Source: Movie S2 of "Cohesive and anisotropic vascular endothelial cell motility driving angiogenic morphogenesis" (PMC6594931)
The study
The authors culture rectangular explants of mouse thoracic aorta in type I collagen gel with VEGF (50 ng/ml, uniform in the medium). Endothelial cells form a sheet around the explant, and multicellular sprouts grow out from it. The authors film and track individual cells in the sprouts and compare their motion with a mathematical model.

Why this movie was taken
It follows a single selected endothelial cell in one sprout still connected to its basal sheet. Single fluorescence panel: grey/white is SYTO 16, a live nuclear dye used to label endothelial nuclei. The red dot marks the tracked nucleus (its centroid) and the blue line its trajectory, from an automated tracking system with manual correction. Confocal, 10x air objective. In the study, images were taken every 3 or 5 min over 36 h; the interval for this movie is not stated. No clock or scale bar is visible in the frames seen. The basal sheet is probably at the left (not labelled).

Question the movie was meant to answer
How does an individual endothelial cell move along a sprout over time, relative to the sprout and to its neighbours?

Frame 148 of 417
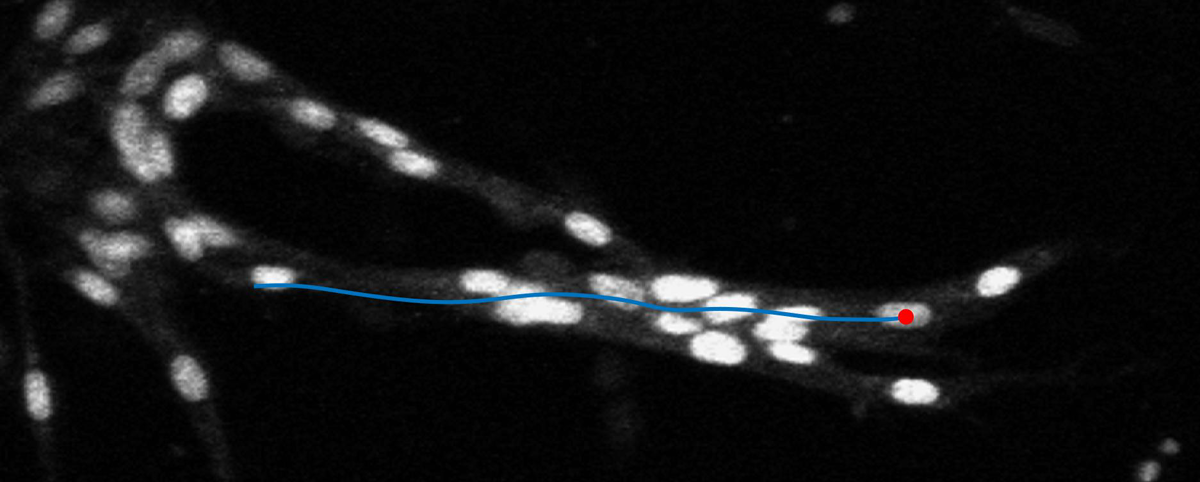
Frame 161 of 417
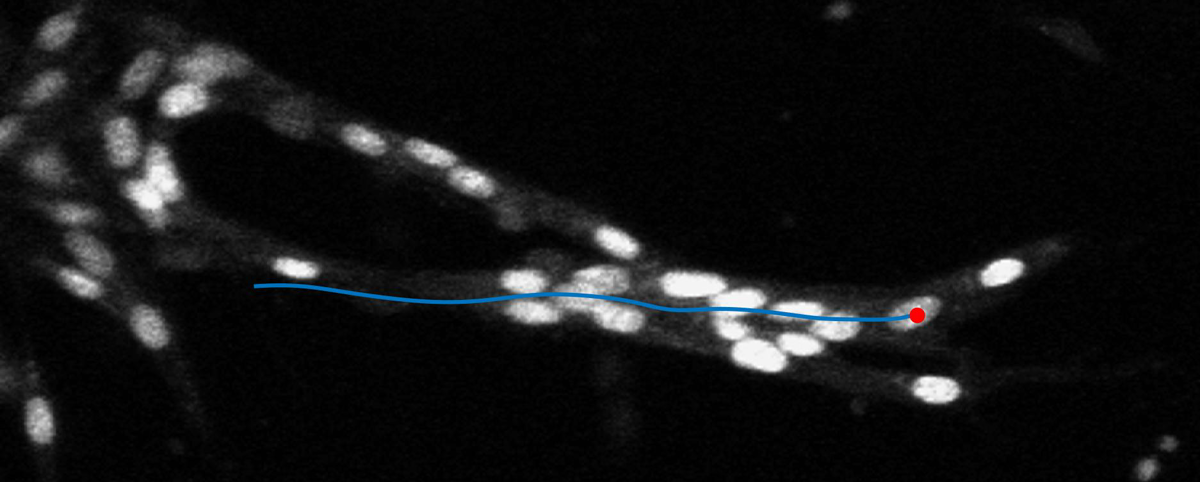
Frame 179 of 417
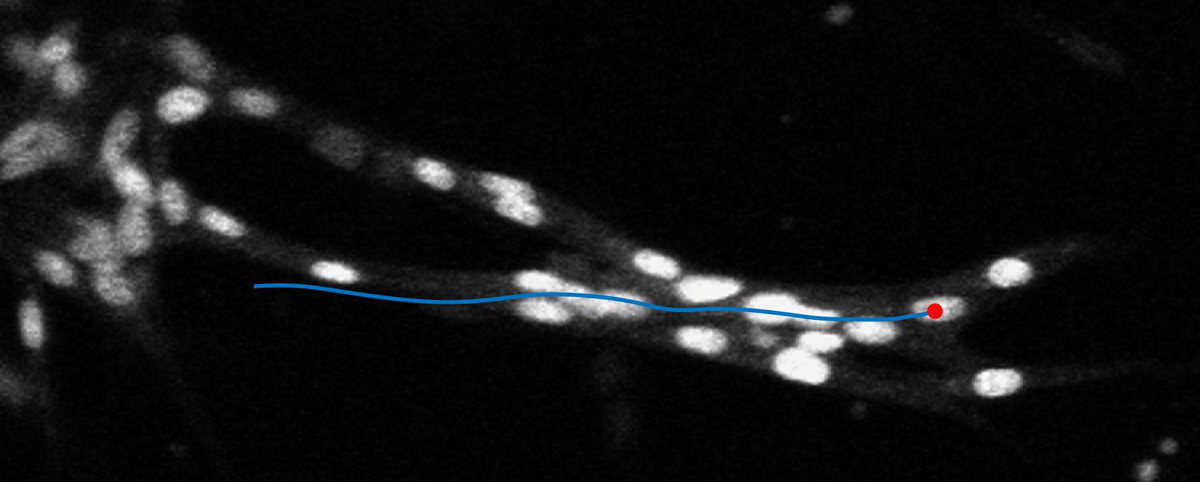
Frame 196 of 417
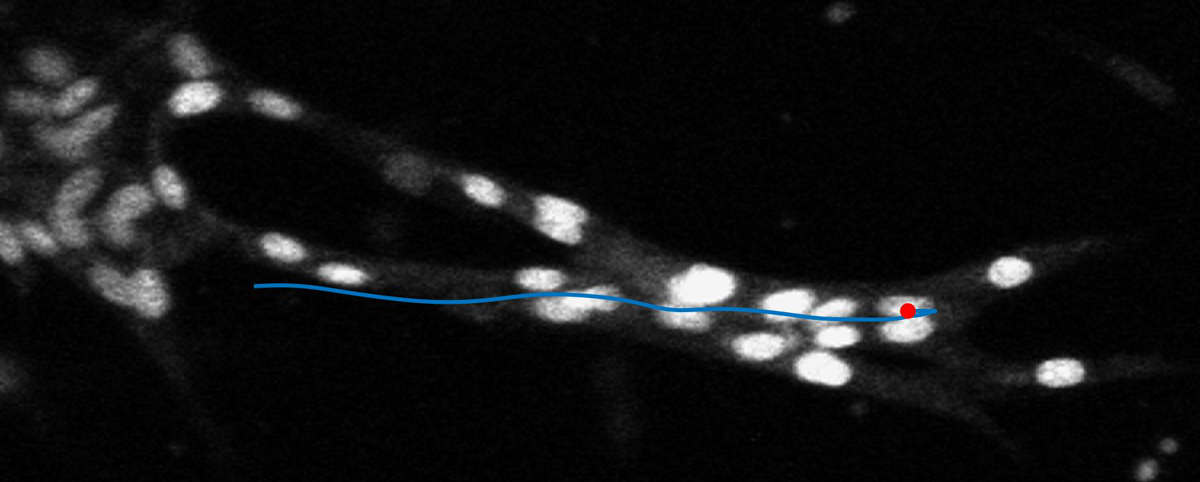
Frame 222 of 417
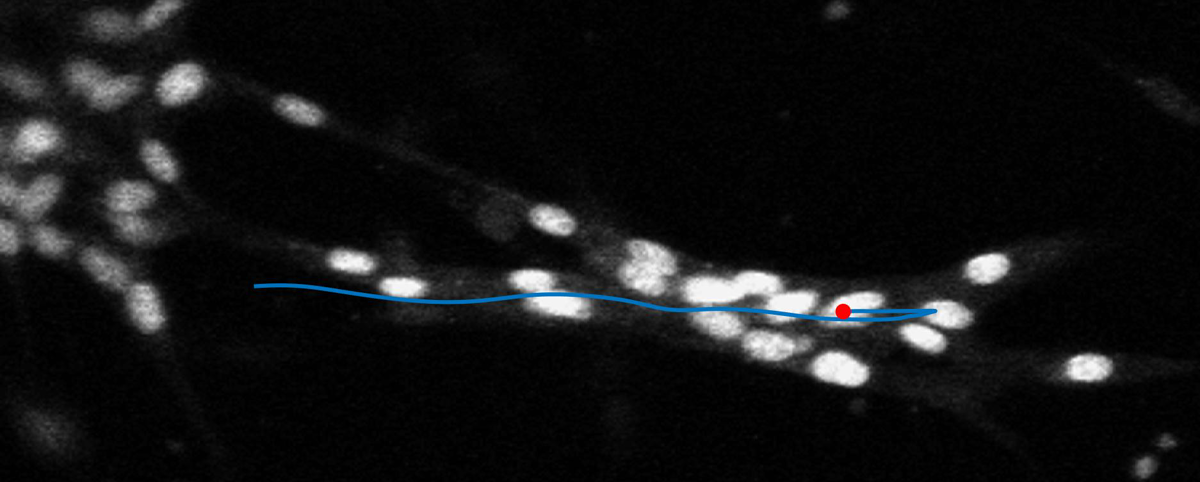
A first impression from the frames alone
Arrest of the main tip and reversal of the tracked cell coincide with arrival of the second sprout. The main leader nucleus nearly stops around frames 161-179, just as the second sprout's leader comes to abut the main cord. The tracked cell turns back around frames 180-196, as that leader overlaps a main-cord nucleus, and the main leader drifts back by frame 222. The confluence lies well behind the tip, so if the events are linked a signal must travel along the cord, for example through tension, calcium or Notch-type contact signalling. The background does not predict that fusion resets motility at a distance. It is one coincidence, and the side-branch leader keeps advancing, which argues against a global stop signal.

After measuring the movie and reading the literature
Sprout stall and U-turn probably not fusion-driven
In one filmed vessel sprout the tip stalls and a cell turns back at about the time a second sprout's nucleus reaches it, but the slowing began before the sprouts touched and 4 of 9 turn-backs came earlier, so the movie does not support a fusion signal and does not settle the true cause.

First, what is missing: nothing here manipulates fusion, and only one branch was tracked through one fusion. The cause of the stall and turn is therefore untested.

The movements are real. The leading nucleus peaks near frame 190 and drifts back. The tracked cell turns at about frame 180, as the second sprout's leading nucleus reaches the cord at about 161-191. Drift is too small to matter.

The proposed link is not supported. At high gain the second sprout's process already touches the cord at about frames 97-116, 3-4 hours before the turn. The leader did not slow then; it had been slowing since frame 21 and held 1.7-2.1 pixels per frame to frame 140. Movie S1 covers the same branch earlier. Of 9 reversals I found, 4 precede contact. Rates are not higher afterwards: 4 in 1,547 cell-frames before, 5 in 3,863 after. The side-branch leader sped up during the supposed stop.

Some results lean the other way. Two of the nine reversals and the leader's peak fall together at nuclear abutment, though about 1.8 reversals are expected in that window by chance. In S3(a), the one other fusion measured, the tip slipped back 34 pixels after joining before advancing from 661 to 832. A brief local effect cannot be excluded; the other fusion-like movies were only glanced at.

The source paper reports both events for this branch: stagnation after 18 hours with saturated cell inflow, and U-turns right after a follower comes close (Figs 2b, 3d, 3f). My measurements fit this only partly. The base of the cord does empty, from 5,656 to 726 pixels of bright nuclei by frame 161, with a rebound at 121, but the leader's early slowing happened while the base was still full. A follower did pass the tracked cell. Across all reversals, however, a close follower was present at 5 of 9 turns against 137 of 306 forward-moving samples, so followers are not clearly special. The paper's trigger is a plausible inference, not something I confirmed.

Nearest papers opened: the source itself; PMC4654812, in which overtaken leaders go backwards as a side effect of sprouting; and PMC2762315, a simulation in which fusion flips nearby cell fates. What is new is only a negative timing check in one branch.

Verdict: real movements, loose coincidence. Fusion is not a necessary trigger of reversal in this branch (4 of 9 came first); a remote fusion signal is unlikely (about 6%), and the actual cause stays open.

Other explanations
1. Fusion sends a stop/turn signal along the cord (about 6%). Tests needed: many fusions aligned to contact, and ablation of the joining leader; neither can be run here. For: nuclear abutment, the leader peak, and 2 of 9 reversals (S1 357, 359) coincide; S3(a) tip slipped back 34 px about 5-13 frames after joining. Against: contact was at 97-116 with no slowing; reversal rates 4 in 1,547 cell-frames before contact v 5 in 3,863 after, and 4 in 2,475 v 5 in 2,935 split at abutment (a check denominators); the side leader ran at 3.2-3.3 px/frame in 161-200; S3(a) then advanced.
2. Merger adds crowding or tension that helps an already slowing tip stop (about 12%). For: nuclei pile up distally; side leader also stops later, after ~200-260. Against: nothing separates it from supply loss.
3. Drift, focus or tracking artefact (about 2%). Against: x drift is 2 px or less to ~frame 210, and the paper plots the same turn.

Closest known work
PMC6594931 (opened, source): same cell, stall and turn, attributed to cell inflow and followers. Differs: does not discuss the merging sprout. What is left as new is only the negative timing check, in one branch.
PMC4654812 (opened): models in which overtaken leaders move backwards as a side effect of sprouting; not about fusion as a trigger.
PMC2762315 (opened): model predicting that tip fusion flips tip/stalk fates nearby via Dll4-Notch; nearest to the proposed signal, but local, simulated, and about fate.
PMC8380458, PMC2685470 (openings only): zebrafish anastomosis and VE-cadherin; no distant stall seen there.

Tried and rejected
Velocity step at contact: none. Reversal rates before/after contact: no rise, but only 9 events, one branch, and a ~8 micron threshold below the paper's 20 micron U-turn criterion. Follower proximity as a specific cause of turning: 5 of 9 v 137 of 306, not supported by my test. Passing after the turn: rejected as circular. S1 tracks were re-linked by me from drawn dots and break in overlaps (track 29 may continue track 7), so track 29's decline was not counted as a separate turn; cells left of x=250 are missing, so followers of early turns can be missed. Late automatic side- and second-leader tracks not trusted (jumps, swaps). S3(a) distal nucleus not trusted after ~77.

